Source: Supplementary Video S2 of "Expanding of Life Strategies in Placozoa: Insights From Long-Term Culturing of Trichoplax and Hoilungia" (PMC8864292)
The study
The authors kept four placozoan species (Trichoplax and Hoilungia) in culture for years and recorded body shapes, feeding, behaviour and reproduction under different food and culture conditions. Placozoans are flat, transparent, millimetre-scale marine animals that normally glide on a substrate with cilia.

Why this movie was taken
It documents living Trichoplax adhaerens (H1 haplotype, Grell's strain) in an aging culture. The animals are untreated and unlabelled, so colours are natural. The pale grey bodies are placozoans. Cultures were kept in artificial seawater in Petri dishes, usually with a film of the green alga Tetraselmis marina; the green background is probably this film, though the caption does not say so. Single panel, ordinary light imaging through a microscope or camera. The focal plane may not be the same throughout. There is no printed clock or scale bar; frame interval and playback speed are not stated.

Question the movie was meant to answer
Where are the animals in the dish, in depth and relative to the bottom, and what do their position, shape and movement look like over time?

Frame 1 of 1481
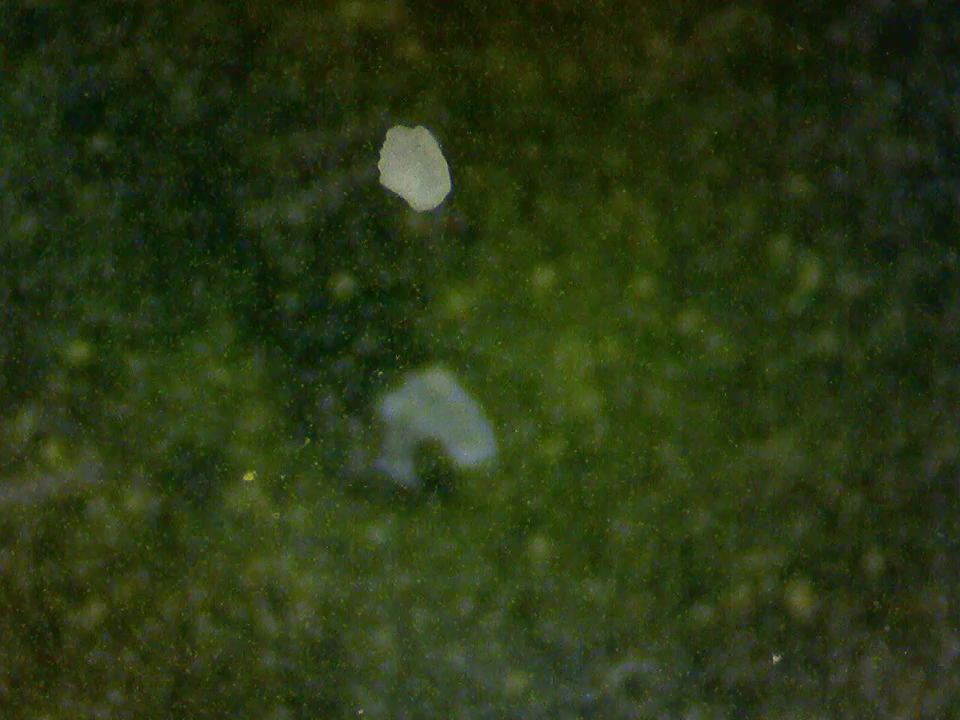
Two Trichoplax adhaerens share this aging culture, apparently at different depths. Each animal is a thin plate with no mouth, gut, muscles or neurons wired by synapses. From other work, a lower epithelium of ciliated cells drives gliding, while lipophil and gland cells release the contents that lyse and digest algae beneath the body. A thin upper epithelium covers the plate, and fiber cells lie between. Contractile epithelial cells and locally acting secreted peptides help the sheet change outline and coordinate without a fixed front.

The movie asks whether animals in an old culture still keep to the algal film on the bottom, or leave it, and how they then move and hold their shape.

One animal is compact and spread flat, its finely scalloped rim sharp along with a scatter of fine specks, while the probable algal film is blurred. It therefore lies off that film, probably higher, perhaps gliding along the underside of the water surface; a single focal plane cannot prove this. The second animal is blurred like the film, so it probably lies nearer the bottom. Its body curves around a deep notch, which could be ordinary reshaping, folding or an early stage of fission. One frame cannot show movement or feeding.

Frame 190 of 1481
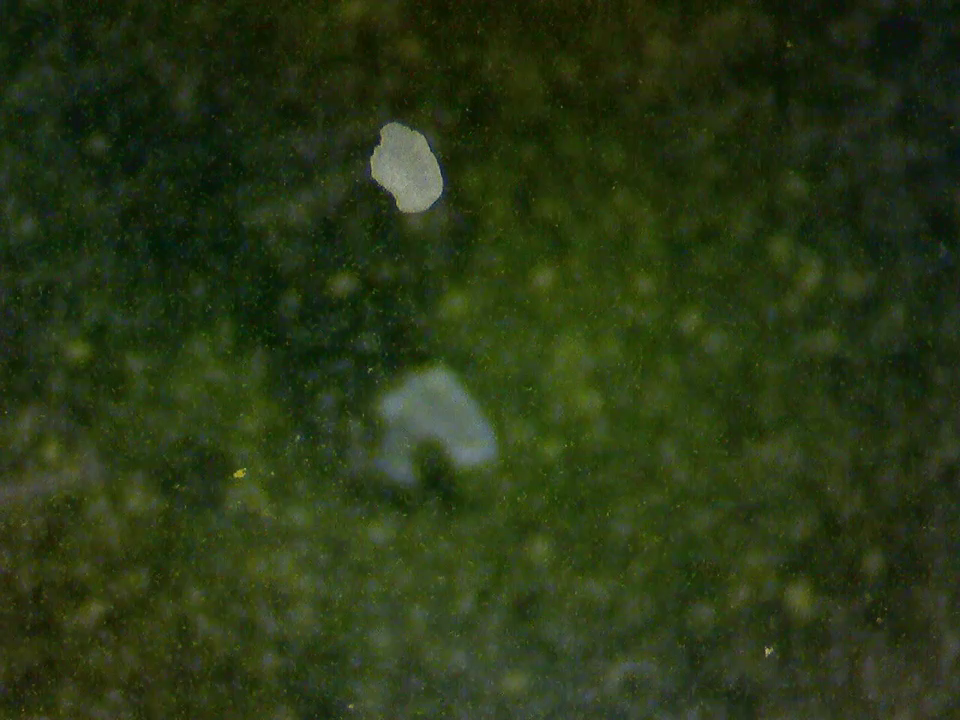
The sharply focused Trichoplax is mostly being carried by the layer it occupies, with little gliding of its own. It and the equally sharp specks shift by a similar small distance, even through a brief sway back and forth, while the film stays put. That shared motion strengthens the idea that the animal hangs at or just under the water surface, probably held by the surface film, though slight water movement at another height above the film could do the same.

The animal is nonetheless reshaping its plate. It becomes about 5% longer and narrower, one end tapers and the rim on one side draws inward. Local contraction of epithelial or fiber cells, or uneven ciliary pull along the rim, could produce this without net travel.

The lower animal stays in register with the film, supporting its position near the bottom. Its outline, including the notch and the lobes beside it, does not change measurably even though blur would still let a shift like the upper animal's show. The notch is therefore a held shape here, with no contraction of the rim and no separation into two bodies. Blur hides whether it is feeding.

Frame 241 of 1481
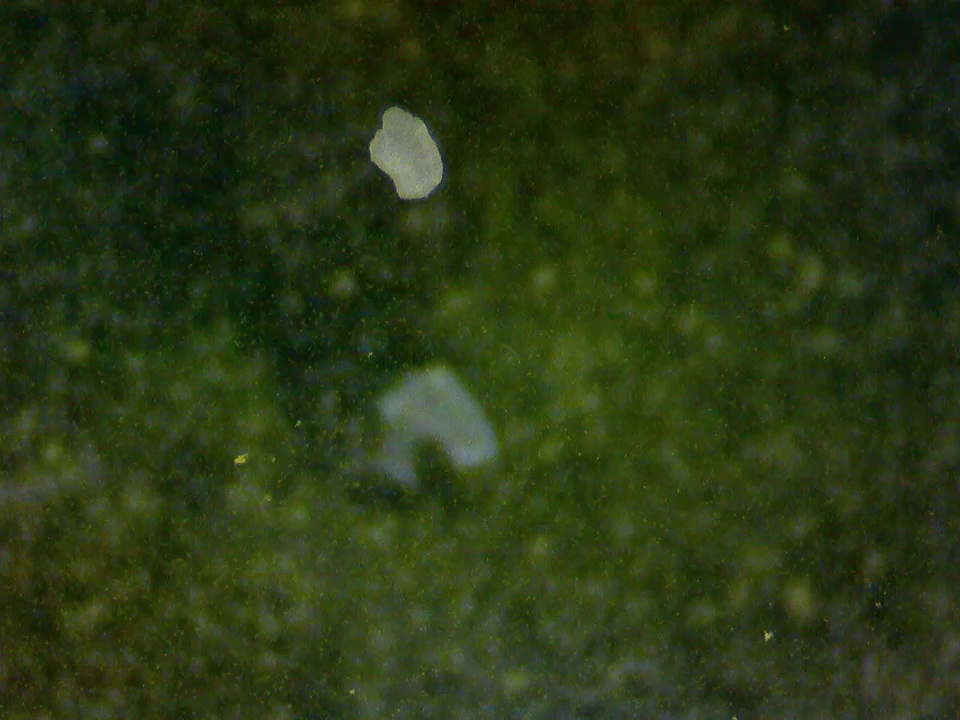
The upper Trichoplax is still being carried, this time in a steady one-way drift. The animal and the sharp specks on either side of it move together by nearly the same distance, while the film and the lower animal stay put. Its lower-epithelium cilia may be beating, but they add no clear travel, as if the plate had nothing firm to pull against. This again fits a surface raft, though not uniquely.

Within the plate, the narrowed end keeps its rounded lobe, set off by shallow indentations on both sides. The lobe looks a little more distinct, but the change is near the limit of what can be resolved, and the body's length and width hold steady. Rim epithelium, perhaps with fiber cells, is probably keeping that margin pinched. Nothing suggests a fission furrow across the body.

The lower animal holds its place and its outline, with notch and lobes unchanged. A notch that neither deepens nor closes argues against progress toward division, and shows no active reshaping either.

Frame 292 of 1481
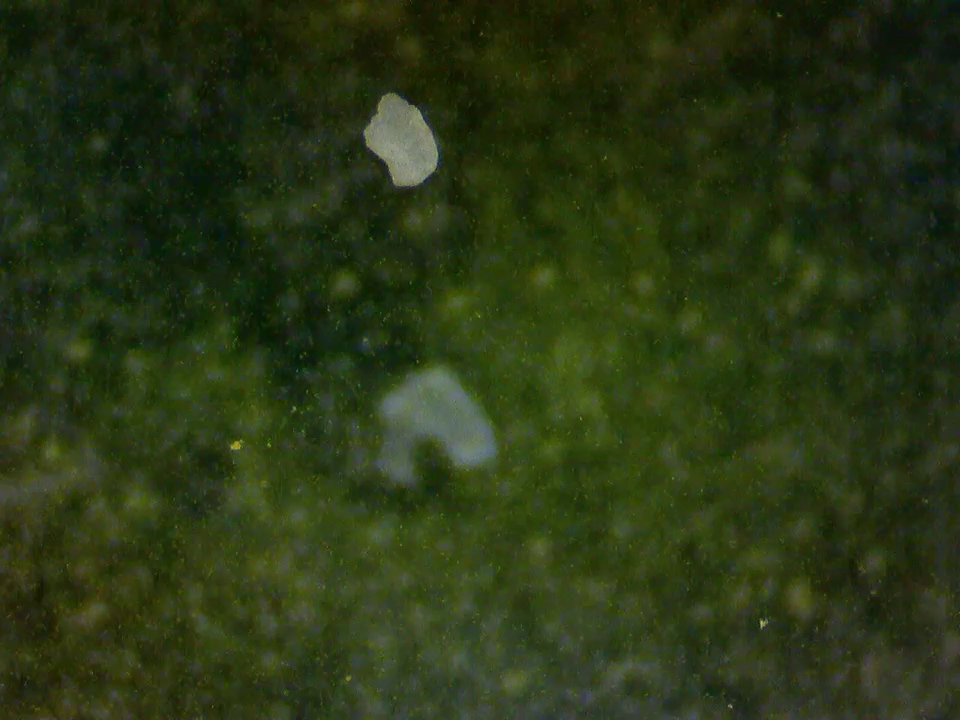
The upper Trichoplax is beginning to draw in one flank while its layer carries it. The shallow inward curve along that side deepens steadily, by about half, while the body keeps almost the same length. Epithelial cells along that stretch of rim are probably shortening, perhaps with fiber cells pulling between the layers; altered ciliary traction or a slight fold could also contribute. The rounded lobe at the narrowed end, with an indentation on each side, persists through the change, so the margin is contracting in one region while another holds its shape. No neck is tightening toward budding.

The plate and the sharp specks far to either side travel almost the same distance in the same direction, whereas the film does not move, so ciliary gliding again adds no detectable travel. The continued match favours a shared surface layer, although slow bulk flow above the film remains possible.

The lower animal stays over the same patch of film with its notch and lobes unchanged, showing no sign of fission.

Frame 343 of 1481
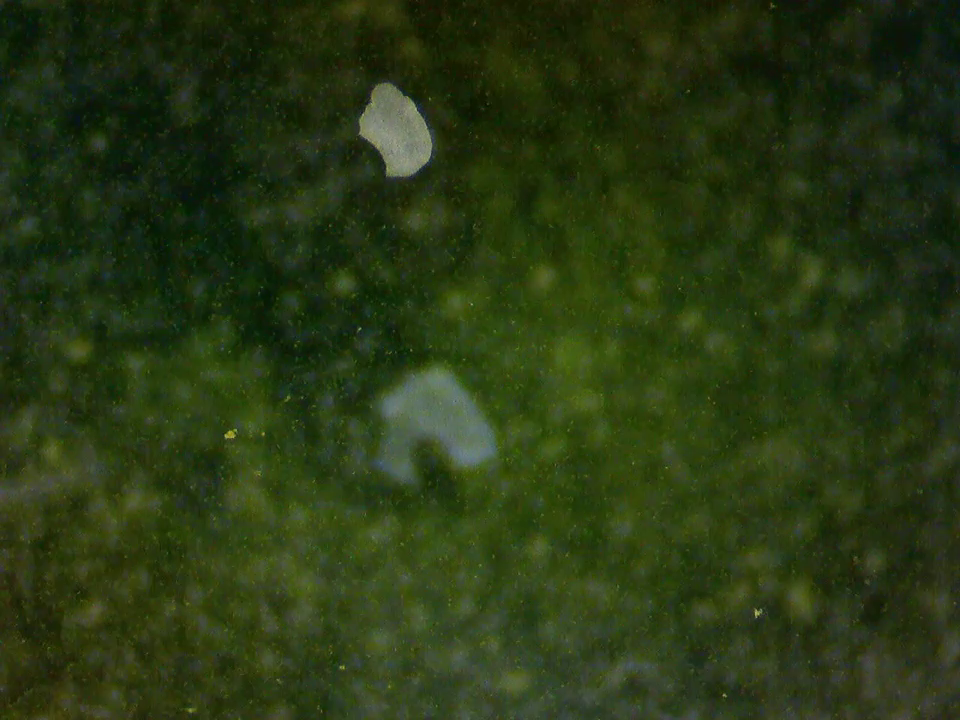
The upper Trichoplax is drawing in its flank more strongly while its layer carries it. The inward curve along that side deepens into a smooth bay, sharpening the corners at either end, while the opposite rim stays broadly convex and the body lengthens slightly. Such one-sided change probably reflects local shortening of epithelial cells, perhaps with fiber cells pulling between the layers. Cilia tugging the two corners apart, or a slight folding of the rim, could produce the same outline.

The rounded lobe at the narrowed end persists, with shallow indentations on both sides. Its steadiness beside a deepening bay suggests that contraction is confined to one stretch of margin, with no progressive neck that would indicate budding.

The plate still travels with the distant sharp specks in distance and direction, so its reshaping yields no detectable locomotion. The lower animal keeps its place on the film and its notch is unchanged, giving no sign of progress toward fission.

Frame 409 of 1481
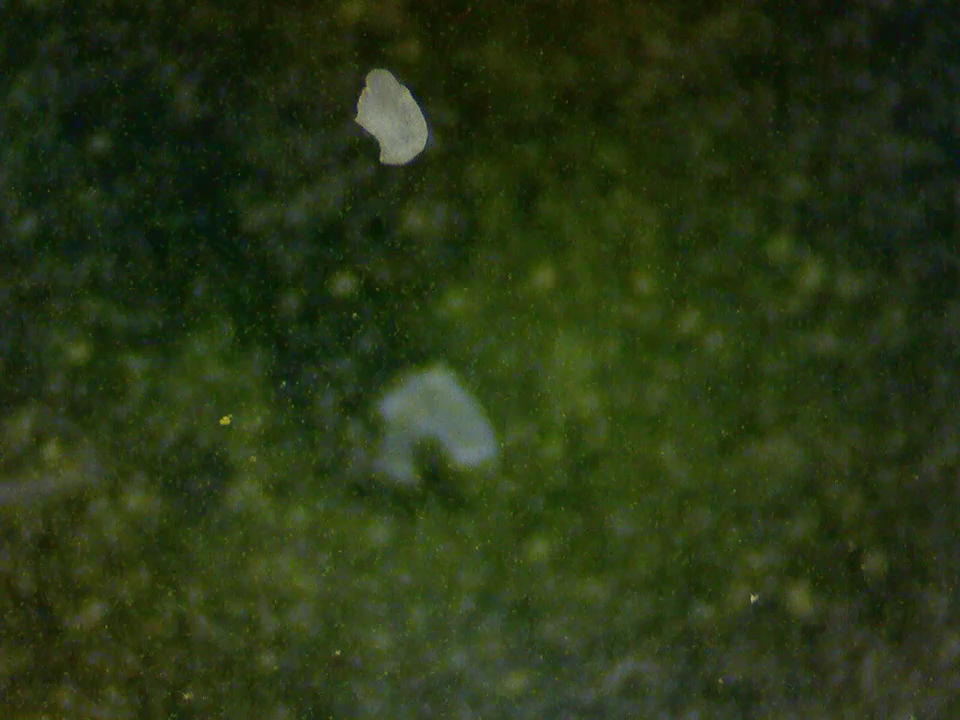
The upper Trichoplax stays a passenger, and the timing of its drift now supports this. The plate and widely separated sharp specks move only slightly at first, then speed up together, covering almost the same distance in the same direction while the film holds still. An animal gliding on its own cilia would be unlikely to match that change of pace, so a moving surface layer or nearby bulk flow is probably carrying it.

The plate's reshaping is now modest. The bay along one flank stops deepening and is held at about the depth it had reached, becoming slightly more angular beneath a sharper corner, so that stretch of rim probably stays shortened or gently folded. The body continues to lengthen a little. The lobe at the narrowed end also remains: the indentation on its convex side holds, while the step on the same side as the bay becomes shallower. The margin therefore seems to ease locally next to a region that stays contracted, and no neck is closing toward budding.

The lower animal keeps its notch and its place on the film, with no measurable change.

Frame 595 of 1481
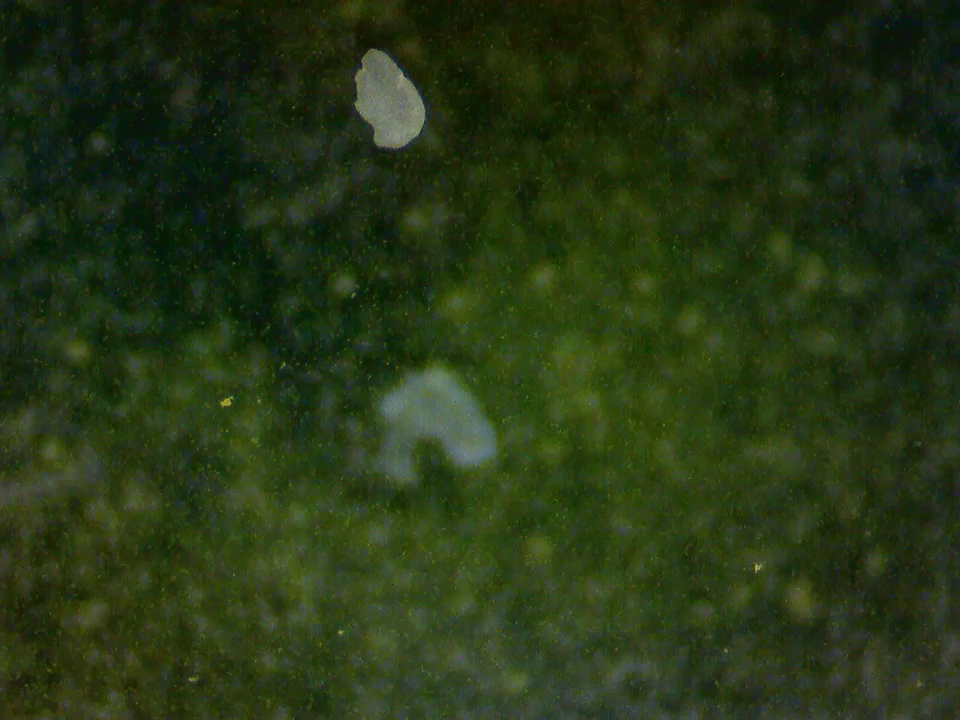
The upper Trichoplax is relaxing the flank it had drawn in. Its bay loses nearly half its depth and the sharp corner beside it blunts, while the body barely lengthens and the rounded lobe becomes more of a taper. The rim's epithelial cells, perhaps with fiber cells, have probably lengthened again, or a fold has flattened. The plate's outline also encloses slightly more area, as expected of a margin that is easing. A small irregularity remains on the convex side, where the margin may still be puckered. This return again argues against budding.

The animal still rides with its surroundings: it and the specks swing to one side and then back together while drifting over a stationary film. The drift is not equal across the layer, because specks far to one side travel nearly twice as far as those on the other, much as a slowly turning raft would. The animal moves slightly less than this turn predicts for its position, which extra drag on a broad plate could explain, so ciliary gliding is not needed.

The lower animal holds its place on the film with its notch unchanged, showing no progress toward fission.

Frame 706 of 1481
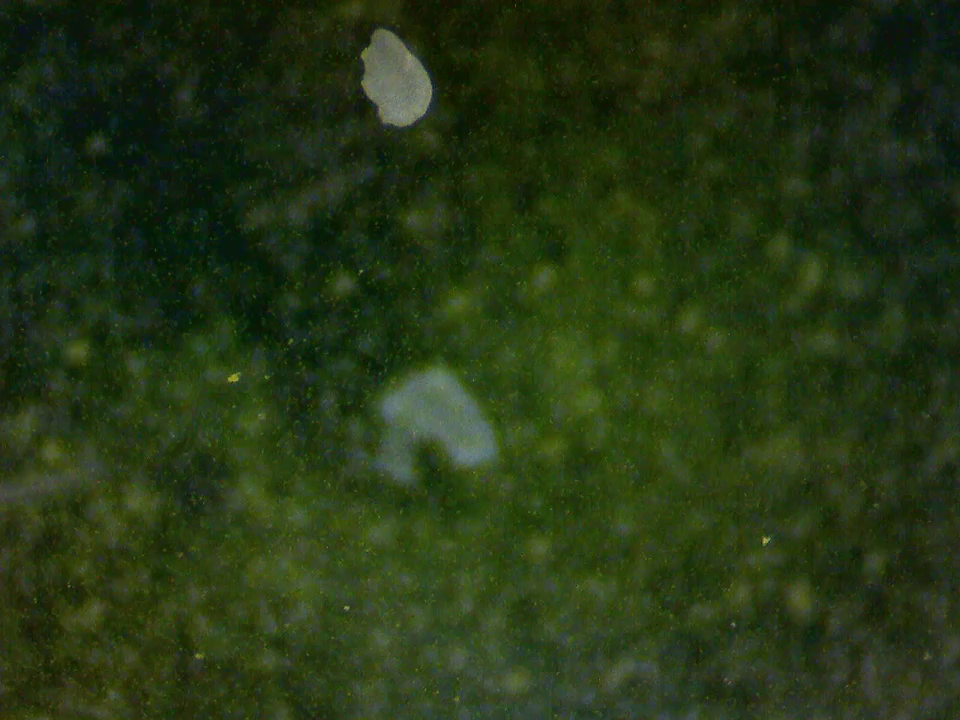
The upper Trichoplax is still being carried, and a late change of course strengthens that reading. The plate and widely spaced sharp specks first drift one way, then all swerve slightly sideways together near the end, while the film stays still. A plate steering by its own cilia would not be expected to turn in step with distant particles. Specks on all sides nevertheless travel slightly farther than the animal, by about a tenth or more, so besides mild shear the plate itself seems to slip a little behind its surroundings, probably through drag or a slightly different depth.

The animal's margin keeps adjusting at almost constant body length. The pucker on its convex side smooths out, and the opposite bay becomes shallower, while a small step sharpens beside the narrowed end. Rim epithelium has probably eased in some places and tightened in another, perhaps with fiber cells, though a small fold flattening or forming would look similar.

The lower animal stays on its patch of film with its thin lobe and notch unchanged, and the notch has not divided the body.

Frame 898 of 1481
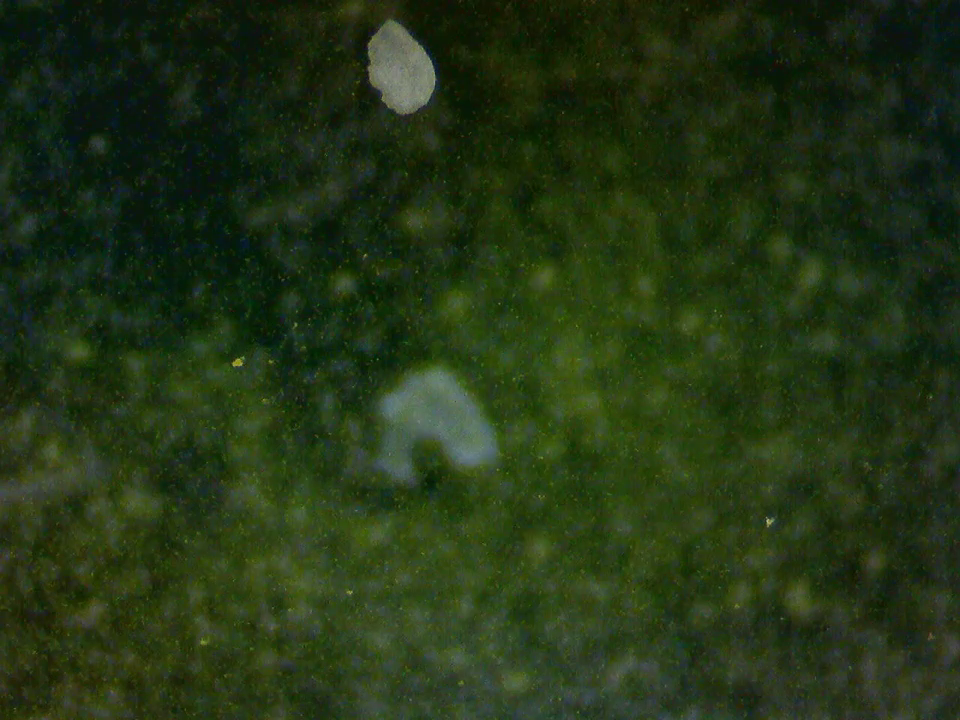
The upper Trichoplax is smoothing its irregular margin into a compact teardrop. The step beside its narrowed end disappears, that end tapers to a blunter point, and the flank below fills out except for a small notch farther along. Local epithelial shortening has probably eased there while the tip tightens, perhaps with fiber cells pulling; small folds flattening would look similar. The plate is also about 6% shorter and slightly narrower, so mild contraction or slight curling is possible.

The animal is still largely carried: it and the specks first sway sideways, then drift together fastest mid-interval and almost stop, over a stationary film. However, its lag behind the specks widens to roughly a quarter of the distance travelled, and it trails nearer ones as well as distant ones, which simple shear or rotation explains poorly. Greater drag on a broad plate could cause the slip, as could weak ciliary gliding against the drift.

The lower animal keeps its notch and its place on the film, giving no sign of fission.

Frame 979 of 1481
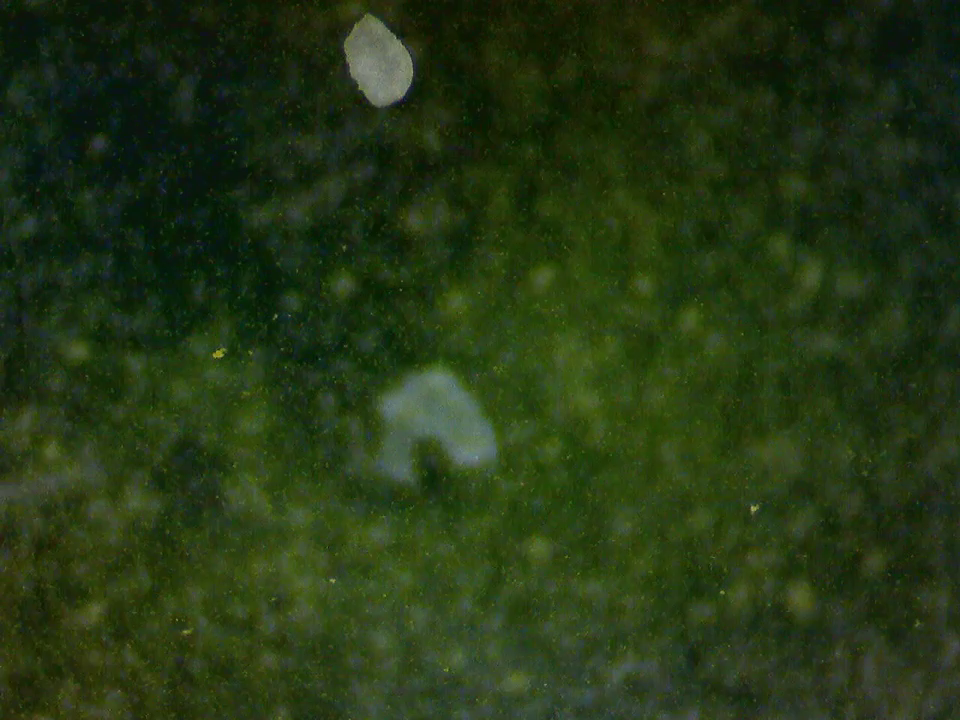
The upper Trichoplax waits and then moves only when its layer moves. The plate and the widely spaced sharp specks stay nearly still for the first half of the interval, then drift off together and slow near the end, over a stationary film. The animal shows little of its earlier lag: it travels about as far as the specks nearest its own level and slightly farther than those beyond the lower animal. The specks' slightly differing headings suggest a gentle turn of the whole layer, which accounts for most of this difference, so the earlier lag is weak evidence for gliding against the drift.

The animal's last flank notch fills out into a straighter edge while the tapered end sharpens to a point, with little change in length or width. Rim cells have probably eased along the flank and tightened near the tip; an unfolding margin could look similar.

The lower animal keeps its place on the film. Its thin lobe and notch are unchanged, with no sign of separation.

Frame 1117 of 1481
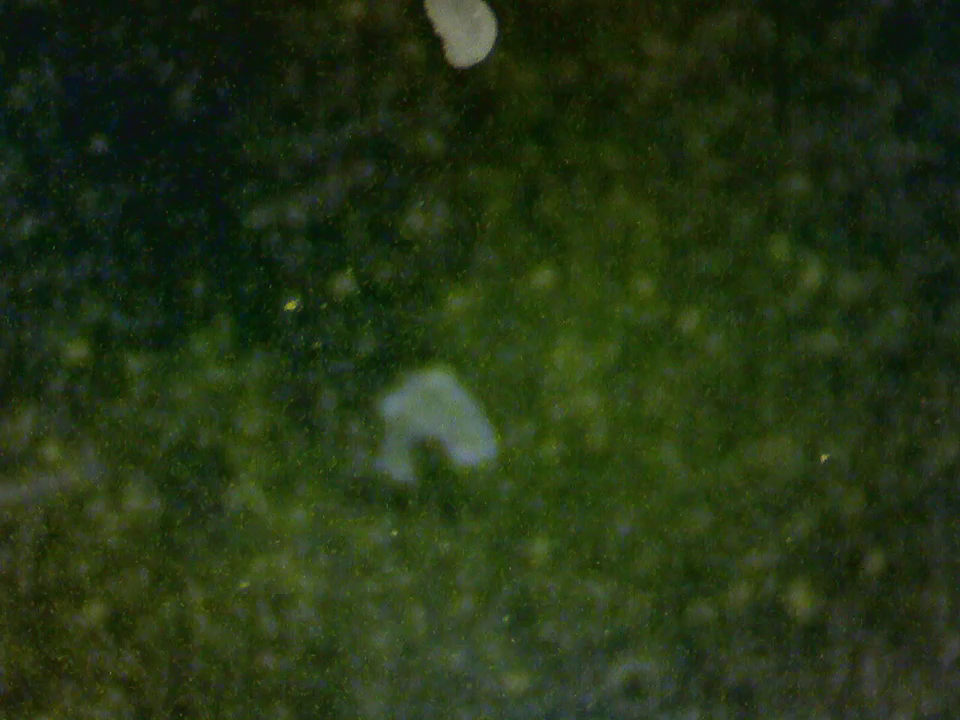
The upper Trichoplax is bending its plate again as its layer carries it partly out of view. The recently straightened flank draws in to a smooth bay and the visible end becomes a rounded lobe, giving this part a bean-like outline. Epithelial cells along that flank have probably shortened again, perhaps with fiber cells pulling; a rim fold could look similar. Because the tapered end is hidden, its length and any narrowing there cannot be judged.

The plate and sharp specks start, pause and resume together, then turn from an oblique course to a mostly sideways one, over a stationary film. Specks nearer the animal's level travel farther sideways than those beyond the lower animal, and the plate farthest of all. That gradient points to shear, so the gentle whole-layer turn I suggested last time is less likely. No ciliary gliding is required.

The lower animal stays on its patch with its notch open and its thin lobe unchanged, and there is no sign of fission.

